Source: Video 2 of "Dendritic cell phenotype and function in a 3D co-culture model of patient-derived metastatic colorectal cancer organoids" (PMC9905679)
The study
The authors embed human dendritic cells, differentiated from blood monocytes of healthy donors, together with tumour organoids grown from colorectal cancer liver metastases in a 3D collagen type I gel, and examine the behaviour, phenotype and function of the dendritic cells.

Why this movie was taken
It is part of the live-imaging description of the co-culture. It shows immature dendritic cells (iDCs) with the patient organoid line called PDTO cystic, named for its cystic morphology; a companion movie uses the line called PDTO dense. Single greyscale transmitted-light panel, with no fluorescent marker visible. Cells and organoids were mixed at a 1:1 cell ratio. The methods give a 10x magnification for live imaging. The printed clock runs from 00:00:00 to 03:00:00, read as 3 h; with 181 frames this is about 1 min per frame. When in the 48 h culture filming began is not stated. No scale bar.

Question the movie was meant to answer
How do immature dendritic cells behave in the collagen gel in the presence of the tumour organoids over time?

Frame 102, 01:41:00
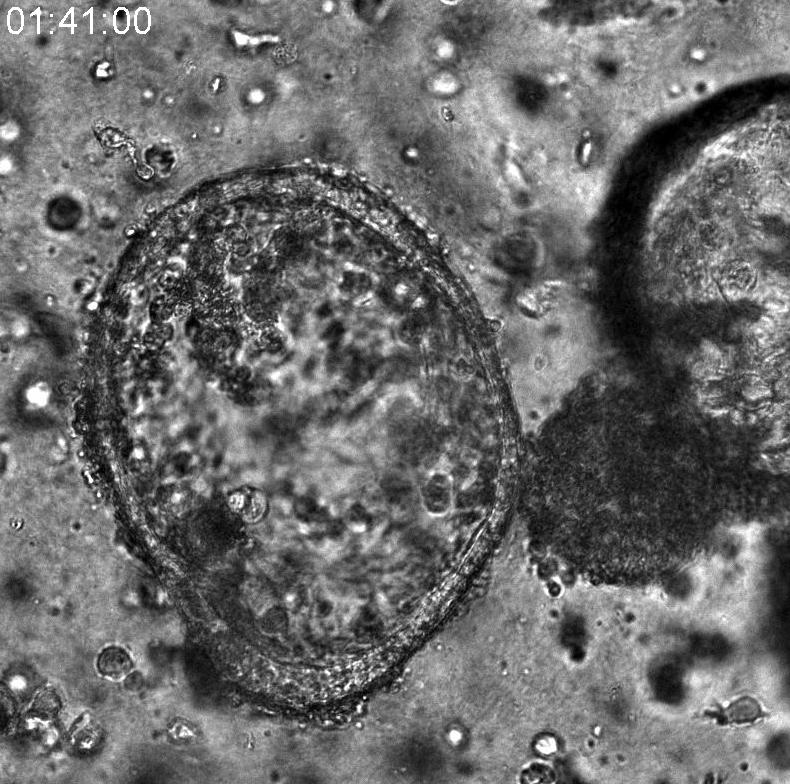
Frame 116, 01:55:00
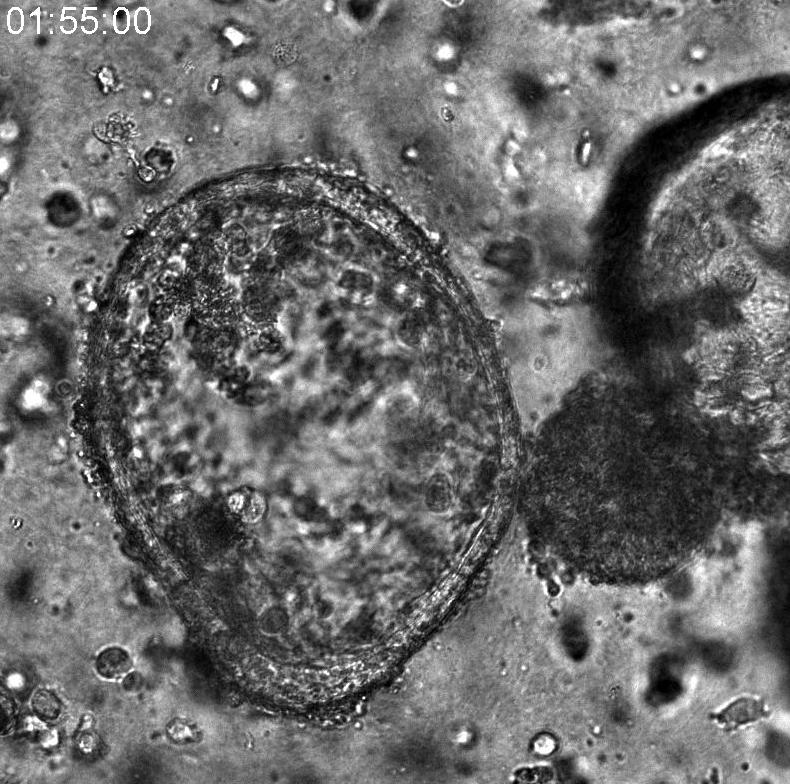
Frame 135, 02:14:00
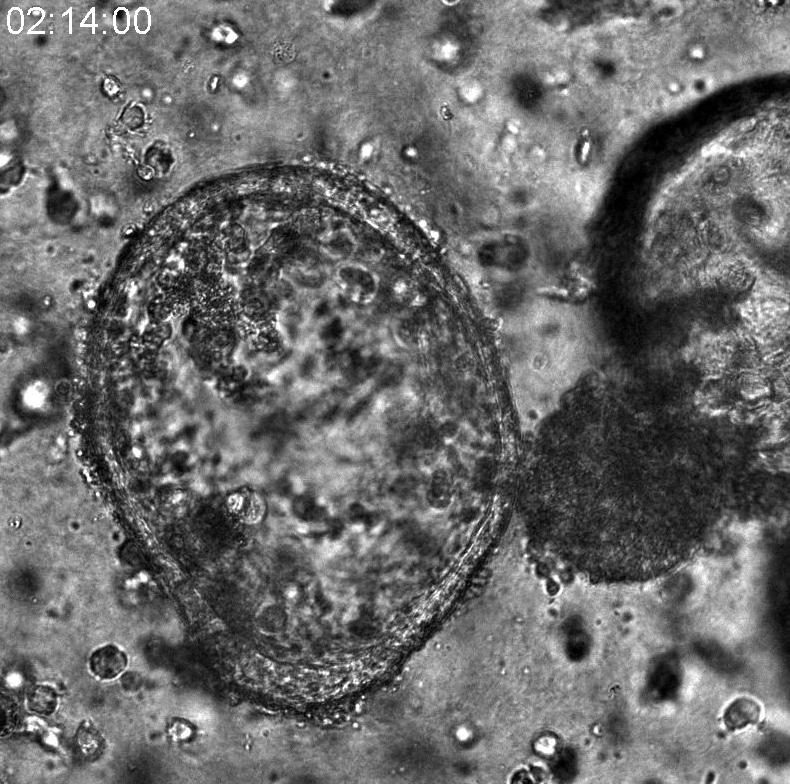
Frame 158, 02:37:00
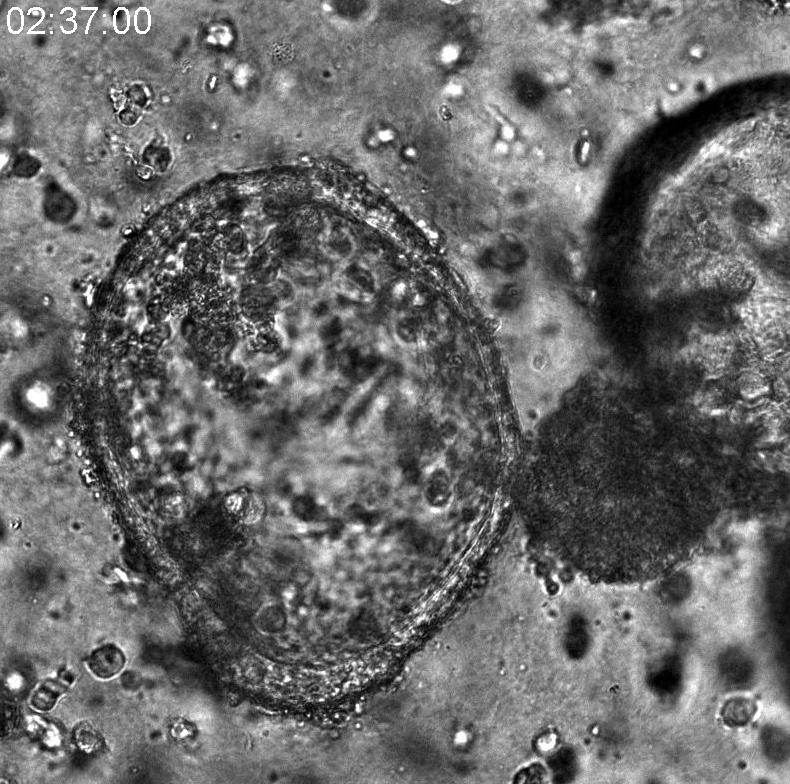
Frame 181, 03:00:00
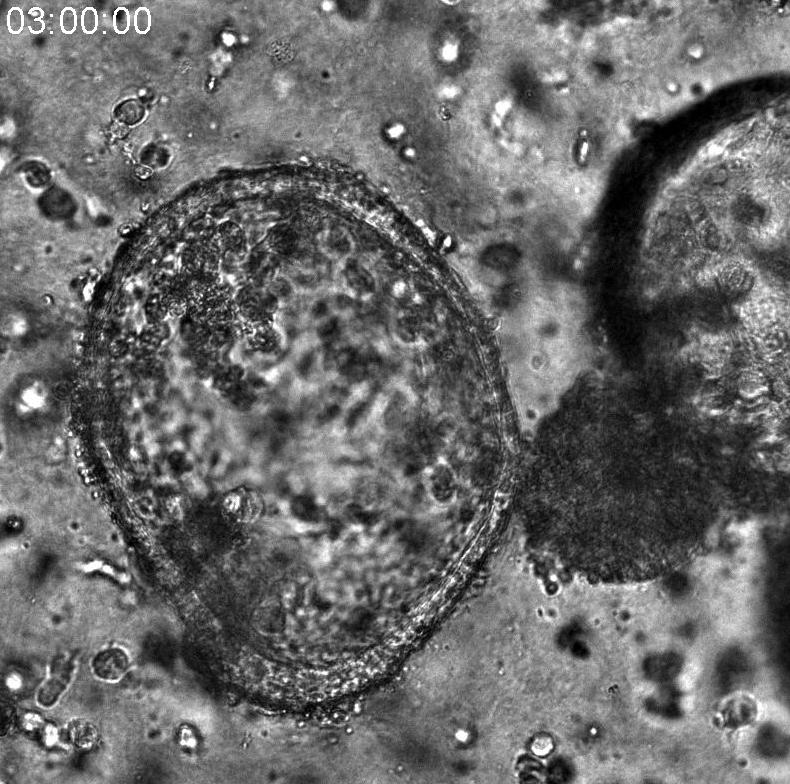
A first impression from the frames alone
The cyst wall line becomes obscured at the contact with the opaque organoid: possible early organoid joining. Seen: early in the movie the bright double line of the central cyst's wall passes continuously in front of the opaque organoid. From about frames 119-124 it darkens at the contact, and by frames 134-155 it appears interrupted by dark material that reaches toward the cyst side, while the wall above and below stays sharp. The line is partly traceable in some later frames. This qualifies my summary statement that the visible wall stays continuous. Established knowledge: epithelial organoids in contact can fuse by remodelling their walls. Inference: the two tumour structures may be adhering or fusing, or opaque tissue or a cell may be creeping over or under the wall. The change is local, so uniform defocus is a poor explanation, but tilt or overlap remains possible.

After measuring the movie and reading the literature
Cyst wall fades twice beside an opaque organoid
At the one place where a hollow tumour organoid touches an opaque one, a stretch of its wall about 20 µm long fades, clears, and fades again over three hours; overlap in a flat image is the likeliest cause, but one film cannot tell this from a change in the wall itself.

A hollow tumour organoid touches a small opaque one throughout this three-hour film. The first reader saw the cyst's wall line fade at the contact from about frame 119 and suggested the two might be joining. What would decide this, a depth stack with labelled membranes, cannot be had from one transmitted-light plane. This is one contact in one film; the companion film's contact is out of focus and tests nothing.

The fading is real. After drift correction the wall at the contact falls from a grey level of about 102 in frames 91-105 to 69 in frames 141-155, and its contrast halves, while the wall just above and below stays sharp. The dim stretch is at most 36 pixels long, about 20 µm by my estimate. About 3% of the outline changes as much. Near frames 147-154 no wall line stands out from the opaque body's texture.

The history differs from the one described. The same stretch was already dim in frames 36-65, cleared fully by 76-105, and began fading again at about 106. After frame 156 a line partly returns. So there were two dimmings and one full recovery. Drift or refocusing may have helped the first.

A further test splits the two. Across the first dimming the wall's fine texture came back about as well as elsewhere (0.61, against 0.52-0.85). Across the second it did not (0.31, against 0.59-0.91, and no better than mismatched places). The wall was still partly dim by then, so a lasting veil could explain this, but so could a changed wall. Contrast also fell more than brightness, which excludes simple shading. Both results weaken my preferred reading.

I still favour overlap, at about even odds: dark or out-of-focus material above or below the wall shifting slightly. A dark body slides along the lumen side and lies farthest away when the wall is bright, but that link reverses after frame 150 and lumen darkness fails a time-shift test. Rearrangement inside a closed wall is the main rival, near 28%.

Joining is less likely, about 10%. The opaque texture moves only 0.5-1.5 pixels, one notch shrinks while the other grows, and no opening between lumens is seen, as it is in fusing cholangiocarcinoma and pancreas organoids. Against me, the bodies do draw about 1 µm closer, and the source's fixed sections show conjoined cysts.

The source passages I read do not mention this contact; Figure 2A shows it without comment. Supplementary pictures could not be displayed.

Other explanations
1) Change within the wall (cell rounding, division, extrusion or sliding), epithelium still closed: about 0.28. For: texture is replaced across the second dimming (0.31); contact texture turns over faster than most wall even when bright (0.83 vs 0.84-0.96 for frames 78-85 v 98-105; 0.78 vs 0.67-0.94 at lag 20); gap of one to two cell widths; bright spots form at its lower edge. Against: no dividing or shed cell identified; a residual veil gives the same statistics.
2) Early adhesion or fusion of the two organoids (first reader): about 0.10. For: contact throughout; relative approach about 2-2.5 px, 1-1.5 µm in 3 h; upper notch area falls 2650 to 2315 px; texture does not return after dimming 2; fusion is established for epithelial organoids. Against: first dimming fully reversed, second partly; lower notch grows 1400 to 1738 px; no lumen opening or transfer seen.
3) A dendritic cell passing over, under or through: about 0.06. For: the paper reports iDCs migrating into organoids. Against: none seen entering or leaving; no marker to test it.
4) Focus, drift or tilt alone: about 0.06, mostly for dimming 1. Against for dimming 2: neighbouring wall keeps contrast.

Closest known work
PMC7903752 (opened in part), nearest: light-sheet imaging of cholangiocarcinoma and pancreas organoids. Touching monolayers initiate an opening joining both lumens, which expands; another pair stayed in close contact without fusing. Same: epithelial organoids in contact. Differs: labelled 3D data and a shown opening. Left as new: only an unexplained, partly reversible fading of a wall at one contact.
PMC6514079 (opened in part): chicken embryo intestinal organoids collide and fuse in Matrigel, prevented by a ROCK inhibitor; filmed over days.
PMC8097322 and PMC12238380 (search openings only): engineered airway organoid fusion; lumen fusion physics.
PMC9905679 (source): shows the field, no comment found.

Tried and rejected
Splice or jump: none near the event. Global defocus as sole cause of dimming 2: neighbouring wall keeps contrast. One-way loss from frame 119: dims, recovers, dims, partly recovers. Advancing opaque tongue: near-contact displacement only 0.5-1.5 px. Notch zippering: upper shrinks, lower grows. Lumen body as proven cause: unstable sign, fails shift test. Pure absorption by an overlying body: contrast falls more than brightness. Unchanged wall reappearing after dimming 2: not shown, r 0.31. Replication in Video_1: no in-focus wall at its contact.

